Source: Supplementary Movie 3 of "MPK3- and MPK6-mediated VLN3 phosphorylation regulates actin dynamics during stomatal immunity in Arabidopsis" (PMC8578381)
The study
The authors study villin3 (VLN3), an Arabidopsis actin-binding protein, and the immune-activated kinases MPK3 and MPK6. They ask whether phosphorylation of VLN3 by these kinases changes how it acts on actin, using purified proteins as well as guard cells of plants.

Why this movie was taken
It is one of a set of test-tube assays comparing actin with different VLN3 preparations and controls. No cells are present. Prepolymerized actin filaments labelled with Oregon green (shown in grey) adhere to the cover glass of a perfusion chamber and are filmed by TIRF microscopy, which shows only what lies close to the glass. Here the protein perfused in is 1 nM recombinant VLN3 phosphorylated beforehand by MPK3, itself activated by the kinase MKK5DD, with 10 µM free calcium. VLN3 and the kinases are not labelled. When the protein arrived relative to the first frame is not stated. Single panel; one image per second; printed clock from 0 to 39 s. Scale bar 2 µm.

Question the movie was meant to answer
What, if anything, happens to the actin filaments over time in the presence of kinase-treated VLN3?

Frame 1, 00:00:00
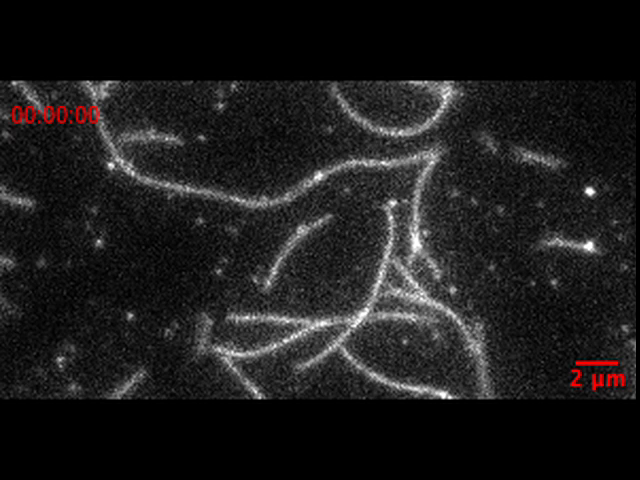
The system is purified actin, stripped of the cell around it. Each filament is a two-stranded, polar polymer of actin subunits, carrying Oregon green so that the polymer itself is seen; VLN3 and the kinases are invisible and can be judged only by what the actin does. VLN3 belongs to the villin/gelsolin family, whose gelsolin-like domains and C-terminal headpiece let members bind along filaments, bundle them, cap barbed ends or, with micromolar calcium, sever them. The 10 µM calcium here permits severing, and the assay asks how VLN3 already phosphorylated by MPK3 behaves. Severing should open gaps within a filament, bundling should draw neighbours together and brighten them, and loss of subunits should shorten filaments from their ends.

At the start the actin is largely intact polymer. One gently bending filament or thin bundle runs unbroken for well over 10 µm, an isolated one spans about 5 µm, and several cross below. The brighter crossings probably reflect overlapping filaments, so they are not in themselves evidence of bundling. Short pieces and spots also lie on the glass, but they could come from shear during handling or from severing before filming, since VLN3's arrival time is unknown. This frame is therefore a baseline for later breaks.

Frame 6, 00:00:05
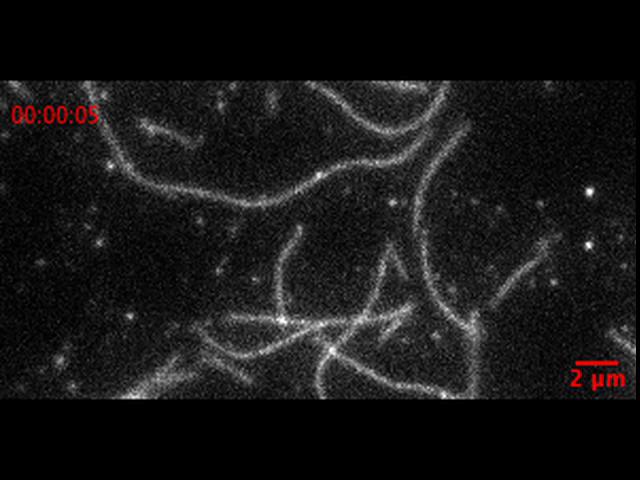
The first candidate severing event occurs here, in the filament running up from the lower crossing to a fixed bright spot. At 3 s, when the authors' arrowhead appears, it still reaches that spot; at 4 s it ends at the marked site, having lost about 2 µm in one second. Subunit loss from an end would probably be far slower, so a break fits better, with the freed piece drifting out of the thin illuminated layer. The evidence is not clean: a mobile short filament crosses that site, and the filament could instead have let go of the glass and folded over, giving the bent tip at 5 s.

Elsewhere, filaments mostly swing on loose attachments. The isolated one pivots without clearly shortening, and the gap beside the long filament's free end opens, closes and reopens, so it is not a new cut. The long filament itself stays unbroken, and no lasting bundle forms. So far this suggests sparse severing, plausible at 1 nM VLN3, but without a control it cannot be assigned to phosphorylation.

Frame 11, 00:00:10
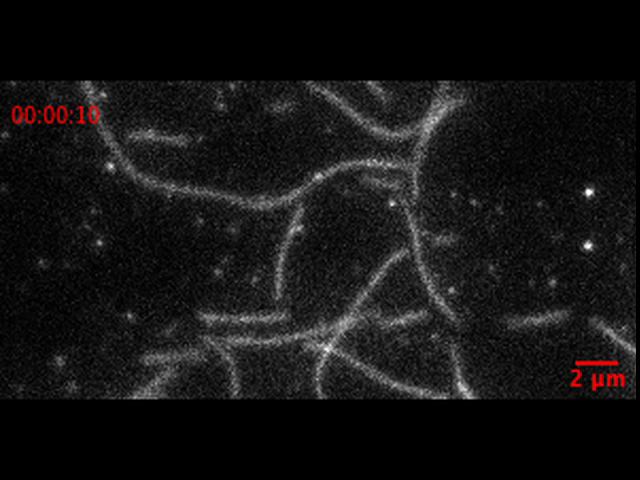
Severing is now better supported, because filaments come apart internally and both products stay on the glass. At the first candidate, the filament stands straight again at 6 s, about as long as before, with its tip roughly 1.4 µm to one side of the fixed spot, so the loss seen at 4 s was folding. The fold was a sharp hinge at the marked site, however, and that is where a gap opens at 7 s, leaving a piece of about 2 µm beyond it. The filament may therefore have been cut or weakened there some seconds before its pieces separated. Stump and piece roughly add up to the previous length, which argues against end loss.

Also by 7 s, the long filament beside it splits mid-length. The gap narrows by 10 s as the loosely held ends swing together, which is probably realignment rather than annealing. At the site arrowed at 7 s, the curved lower filament parts by 8 s and its halves then move independently.

VLN3 probably disrupts subunit contacts at these sites, with calcium permitting it, though light damage or tension could also break actin. The longest filament remains whole, and crossings come and go without lasting bundles.

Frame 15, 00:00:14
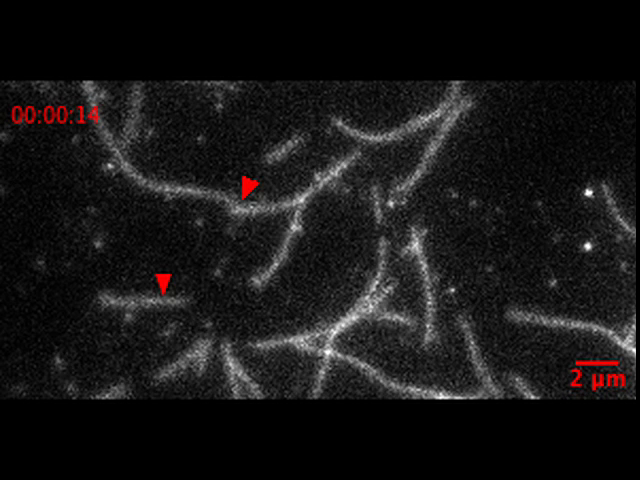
The clearest severing so far occurs in the filament that loops in from the upper border. It is continuous at 11 s, when the authors mark it, and by 12 s it has parted there. Both products remain visible, and each new end swings separately at 13 s, which subunit loss from an end would not produce. A break so abrupt at one internal point fits VLN3 prying subunits apart, though a single cut could also come from light damage.

The filament cut at 7 s meets its partner again at 11 s, but with a kink, and the halves separate by 12 s and stay apart. This supports the view that they had only realigned. A continuous stretch near the right border at 14 s may likewise be two ends lying together.

The longest filament now probably begins to fail: at 14 s it shows a sharp step at the marked site, without a clear gap yet. The other marked filament, about 4 µm long, is still whole. Breaks are accumulating, while contacts keep coming apart rather than maturing into bundles.

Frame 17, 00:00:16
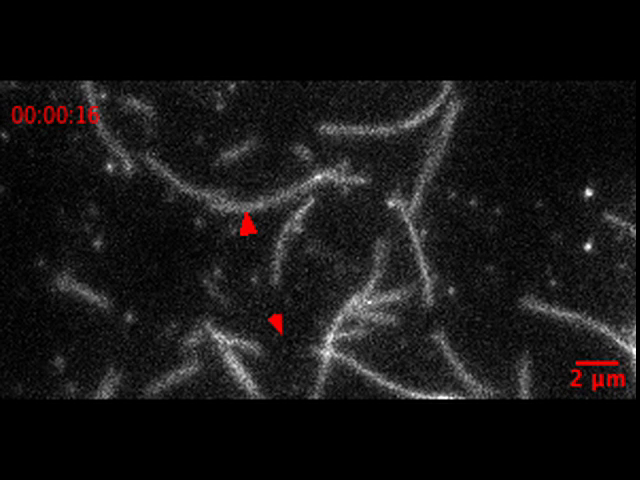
Severing now reaches the longest filament and the isolated one at left, so several filaments fail within two seconds. By 15 s the longest has parted near its upper bend, and at 16 s the two new ends lie side by side, offset. At the step marked at 14 s the filament still runs through, but at 15 s it is nearly twice as bright there, over about 1.5 µm, as it is on either side. Two overlapping strands would give that, so this site may already be cut with its ends lying side by side, or the filament may be folded on itself; by 16 s the brightness is nearly even again.

The isolated filament, about 4 µm long at 14 s, becomes pieces of roughly 3 and 1 µm at 15 s. Total length is nearly conserved, which favours an internal cut over subunit loss. The smaller piece is faint at 16 s, probably drifting from the glass.

At the lower crossing, the branch marked at 15 s is interrupted by 16 s, though lift-off could contribute. Because the isolated filament crosses no other, its break needs no pull from neighbours. This fits calcium-permitted VLN3 severing, but does not exclude light damage or show what phosphorylation adds.

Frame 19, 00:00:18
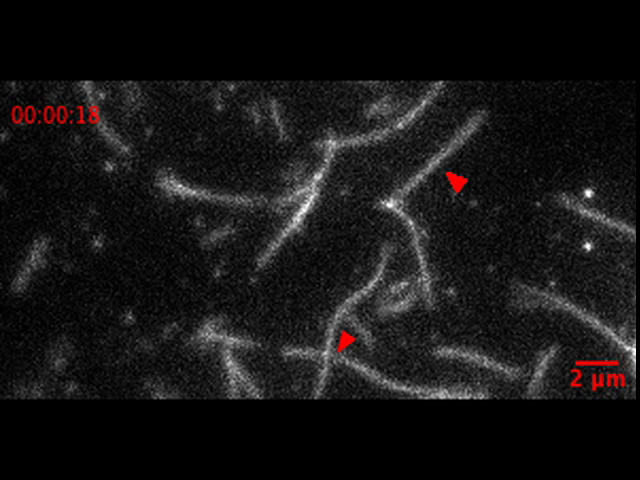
The longest filament is now cut a second time, so one polymer has become three pieces. At 17 s it parts at the site marked at 16 s, close to the earlier step: the middle piece, just under 5 µm long, ends near there while the remainder swings toward the short curved filament below. By 18 s the ends at the earlier upper-bend break stand a little over 1 µm apart, confirming that cut.

The swung remainder probably overlaps the curved filament, which would explain the brighter stretch, and touches the end of the filament looping in from above. Those contacts are new and could be chance overlap rather than bundling or annealing. The isolated filament's larger piece pivots but stays near 3 µm, again arguing against rapid end loss.

At the lower crossing, a short stub visible again on the left suggests that some of the loss at 16 s was lift-off. The two newly marked sites remain continuous. Longer pieces may offer VLN3 more sites to cut, but light damage would favour them too.

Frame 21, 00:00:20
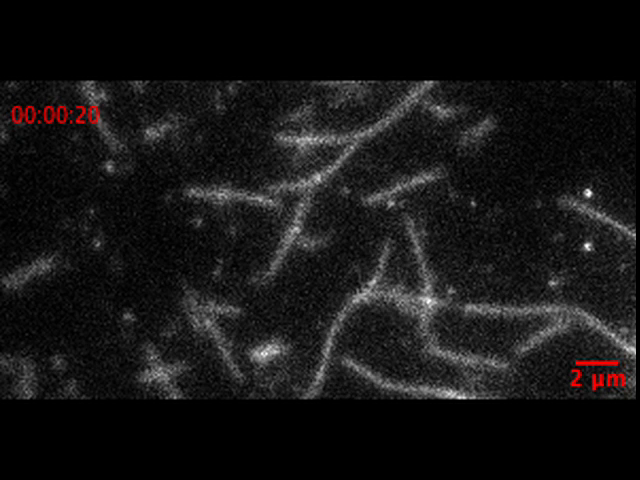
Severing continues, and a cut product is itself cut. The straight filament marked at 18 s, about 6 µm long, becomes pieces of roughly 4 and 2 µm by 19 s, and both are still visible at 20 s. Near-conservation of length again favours an internal cut over subunit loss.

The middle piece of the longest filament shows a sharp kink at the marked site at 19 s, with an arm of about 2 µm beyond it. By 20 s the arm is gone, the body is about 4.4 µm and a fragment of nearly 2 µm lies nearby. The arm could be a tip cut off at the kink. But the piece measured only about 5 µm at 17 s, close to the body alone, so the arm may have been a separate filament touching its end.

At the lower crossing the marked filament parts by 19 s. The left stub then disappears, and the compact bright patch nearby at 20 s could be that fragment, folded.

The brighter stretch seen at 18 s resolves into two diverging strands, supporting overlap over bundling. Mobile pieces now touch end to end at lower right, but these fresh contacts do not show annealing. VLN3 probably breaks filaments without holding them together here, though bent sites may also be mechanically weak.

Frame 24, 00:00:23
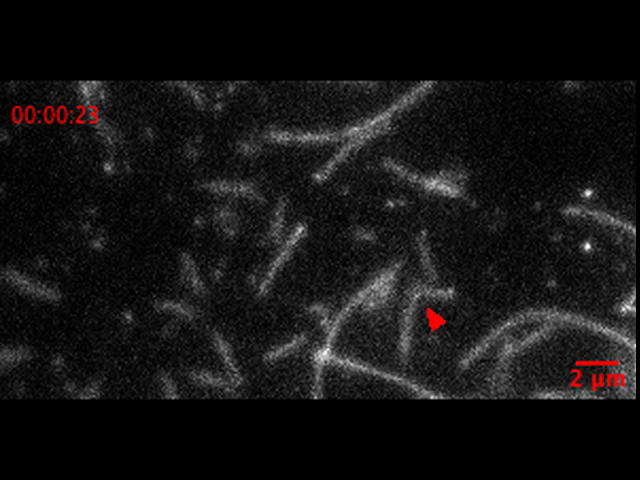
Severing has now turned much of the network into short mobile pieces. The left-hand filament, about 4 µm long at 20 s and marked at two sites at 21 s, is replaced by a roughly 2 µm piece and shorter ones by 22–23 s. That suggests two cuts, although the fragments move too fast to match with certainty.

Below the looping filament, a strand continuous at 21 s is split by a gap at 22 s. Its two parts nearly add up to its former length, but this could be the earlier chance contact letting go rather than a new cut.

The central bent filament is without its lower arm at 21 s, but that arm was a separate filament at 18–19 s, so a contact has let go rather than a polymer been cut. The bent filament brightens and broadens at 22 s, then resolves into thinner segments at 23 s, so this was probably movement or overlap, not bundling. At the lower crossing the gap opened at 19 s is closed again from 21 s, and a stub reappears on the left. Either the two ends have met or the filament had partly lifted off, so that cut is not secure. The newly marked bend shows no clear gap yet.

The end-to-end contact at right has opened, arguing against annealing. The isolated piece still measures about 3 µm, so rapid end loss remains unlikely.

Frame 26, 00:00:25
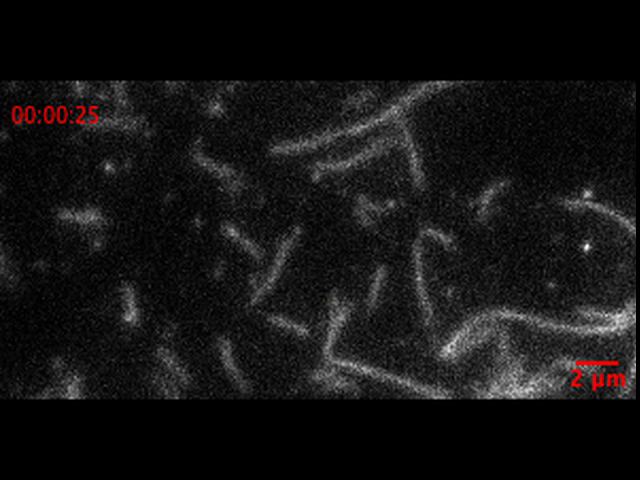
Severing now probably removes the top of the curved filament at the lower crossing. At 24 s it rises unbroken for about 5 µm and is marked at two sites. By 25 s only a stump of roughly 3 µm remains, with a detached piece of about 2 µm beside it. The lengths fit an internal cut, although a faint strand already lay near that position at 24 s and could be this piece. At the lower mark, the arm below the crossing gives way to a diffuse patch, which could be a second cut or a freed end lifting off the glass.

The bend marked at 23 s is not a secure break: it straightens beside a short segment at 24 s, but a hooked filament runs continuously there at 25 s, either still joined or two pieces touching.

The upper forked strands open into separate parallel lines, showing that contact did not bind them. The broad strands at lower right could be overlap or movement, so bundling remains unproven.

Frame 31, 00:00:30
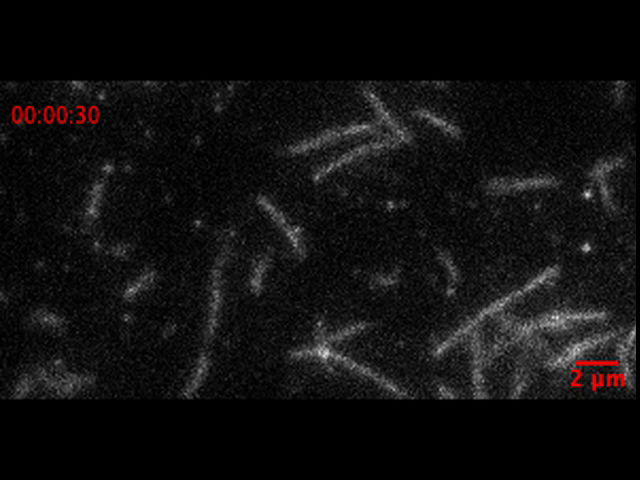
Severing continues, and now it cuts the largest pieces left. The uppermost filament, about 10 µm long and unbroken when marked at 26 s, is by 27 s a roughly 5 µm piece ending near the mark, with the rest folded away beyond it. The filament at the right, still running out of view at 27 s, has a new free end at 28 s and is about 3.5 µm long. The hook separates from its arm at 26 s, and short segments replace the arm by 27 s. The strand marked at 28 s ends near that site by 30 s beside a 2 µm piece, which may be its product or a newcomer.

The lower-right strands brighten together at 28 s but fan apart by 29–30 s, so overlap is likelier than stable bundling. A faint filament of about 8 µm appears at left at 30 s, too fast for growth; it probably settled from solution, although fragments joining cannot be excluded. Polymer therefore comes and goes at the glass, and disappearance alone does not show severing.

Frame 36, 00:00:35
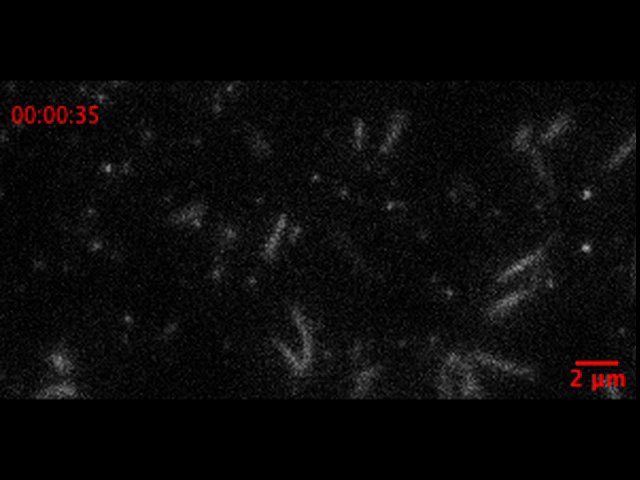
Severing now brings the remaining network down to short pieces, and polymer leaves the glass faster than it is replaced. The upper filament, about 5.5 µm long and whole when marked at 31 s, becomes two aligned pieces of roughly 2.2 and 2.5 µm by 32 s, one of the clearest internal cuts here. The strand just below it, about 4.7 µm long at 31 s, keeps only about 2.5 µm at 32 s with a piece of about 2 µm beyond its new end, so it was probably cut in the same second. Of the two sites marked on the lower branched filament, a new end appears at the outer one by 32 s; near the other, only the side branch separates. At lower right, the filament of about 7 µm probably breaks between 32 and 33 s, but crowding obscures its ends.

By 35 s most remaining pieces are about 2–3 µm or shorter. The total length of visible polymer, steady up to 30 s while filaments were being cut, has fallen by roughly 40%. Shorter pieces have fewer contacts with the glass, so detachment probably explains much of the clearance: one near the right held about 3 µm until 33 s, then all but disappeared within a second, too abruptly for steady end loss. Fixed spots remain visible, so focus loss alone is unlikely. The crowded strands dispersed, again arguing against stable bundling.

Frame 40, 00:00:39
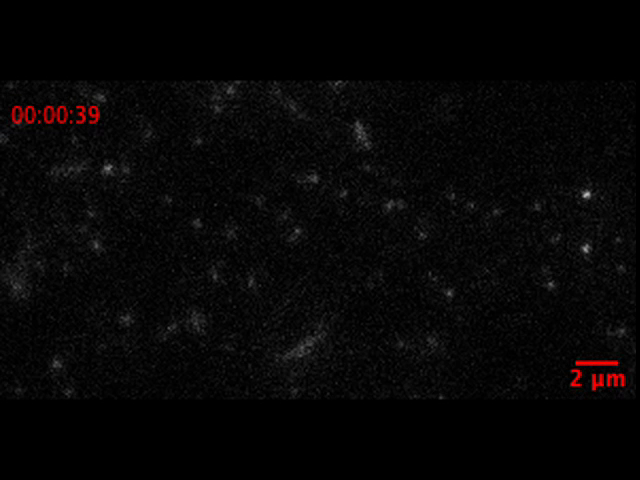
Clearance now overtakes visible severing: the short products leave the glass, and no new cut can be followed securely. The central piece keeps its length of about 2 µm through 37 s, blurs at 38 s and is gone at 39 s. The parallel pair at right smears into a diffuse patch at 36 s and disappears by 37 s. Blurring before loss fits fragments swinging on a last contact and then diffusing out of the thin illuminated layer, rather than shrinking from their ends. The small upper piece pivots without clearly shortening. The V-shaped filament gives two short pieces by 37 s, but its motion at 36 s hides whether it was cut.

At 39 s, fixed spots and a few faint pieces of about 2–3 µm or less remain. The spots have dimmed by roughly 15–35% since about 30 s, so fading or slight defocus adds to the loss but cannot account for it. Overall, filaments fragmented without stable bundling, consistent with severing by kinase-treated VLN3. In the companion movie of activated MPK3 without VLN3, long filaments persist to 39 s, so light or kinase alone is an unlikely cause. What phosphorylation adds needs cut counts against untreated VLN3 in repeated fields.

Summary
Purified actin filaments are polar polymers held together by subunit contacts. Villin-family proteins can bundle, cap or, with calcium, sever them. At 0 s the actin is mostly long filaments, one unbroken for well over 10 µm. The first visible separations come at 7–8 s. A clear internal cut follows at 11–12 s in the looping filament, where both new ends remain and swing independently. The longest filament, whole until about 14 s, parts by 15 s and again at 17 s, and by 19 s a cut product is itself cut. By 25 s much of the network is short mobile pieces, and at 31–32 s a filament of about 5.5 µm becomes pieces of roughly 2.2 and 2.5 µm. Products often nearly add up to the parent length, which fits internal severing by VLN3 better than subunit loss from ends. Contacts between filaments come apart without forming stable bundles. The total length of visible polymer stays nearly steady to 30 s, so filaments are cut before they are lost. After that short pieces mostly leave the glass, and at 39 s only fixed spots and a few faint pieces remain.

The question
The movie answers partly. Filaments visibly fragment at internal sites over tens of seconds, as expected if kinase-treated VLN3 retains calcium-permitted severing. The best evidence is at 11–13 s, 14–15 s (isolated filament), 14–18 s (longest filament) and 31–32 s. The frames show no stable bundling. By itself the movie cannot show whether phosphorylation changes severing, but the paper's companion movies help. With activated MPK3 and no VLN3, the authors mark no breaks and long filaments persist to 39 s, so light damage or kinase alone is unlikely to explain the cuts. With VLN3 alone they mark 7 breaks, against 23 here, about twice as many here per length of visible filament, and long filaments survive. VLN3 with MKK5DD (6 marks) and VLN3 S779A with activated MPK3 (4 marks) also keep long filaments. This points to more severing after MPK3 treatment, but it is one field per condition, the starting densities differ and the marks are the authors' choice. The near-empty field at 39 s overstates severing, since detachment probably explains much of the late loss, dimming adds a little, and some filaments also arrive from solution.

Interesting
Breaks seem to accelerate, with few before 10 s and many from 14 to 32 s. VLN3 may still be arriving or may need to accumulate on filaments; light damage building up is less likely, given the intact kinase-only field. Moderately sure of the trend, unsure of its cause. Test: time the perfusion, image labelled VLN3, vary the exposure, and count cuts per micrometre of filament per second.

Some cuts fall at or near bends (the hinge of 4–5 s that opens at 7 s, the upper bend at 15 s). Curvature may strain subunit contacts and help VLN3 sever, or a sharp hinge may be a cut whose ends still touch. Low confidence: straight filaments also break. Test: map cuts against curvature, with and without VLN3.

New ends neither visibly shrink nor lastingly rejoin at the clearest cuts; the isolated piece stays near 3 µm from 15 to 23 s. VLN3 may cap barbed ends after cutting, but ordinary subunit loss could be too slow to resolve here. Low confidence. Test: add profilin-bound actin monomers and ask whether new ends grow, using two-colour filaments to detect annealing.

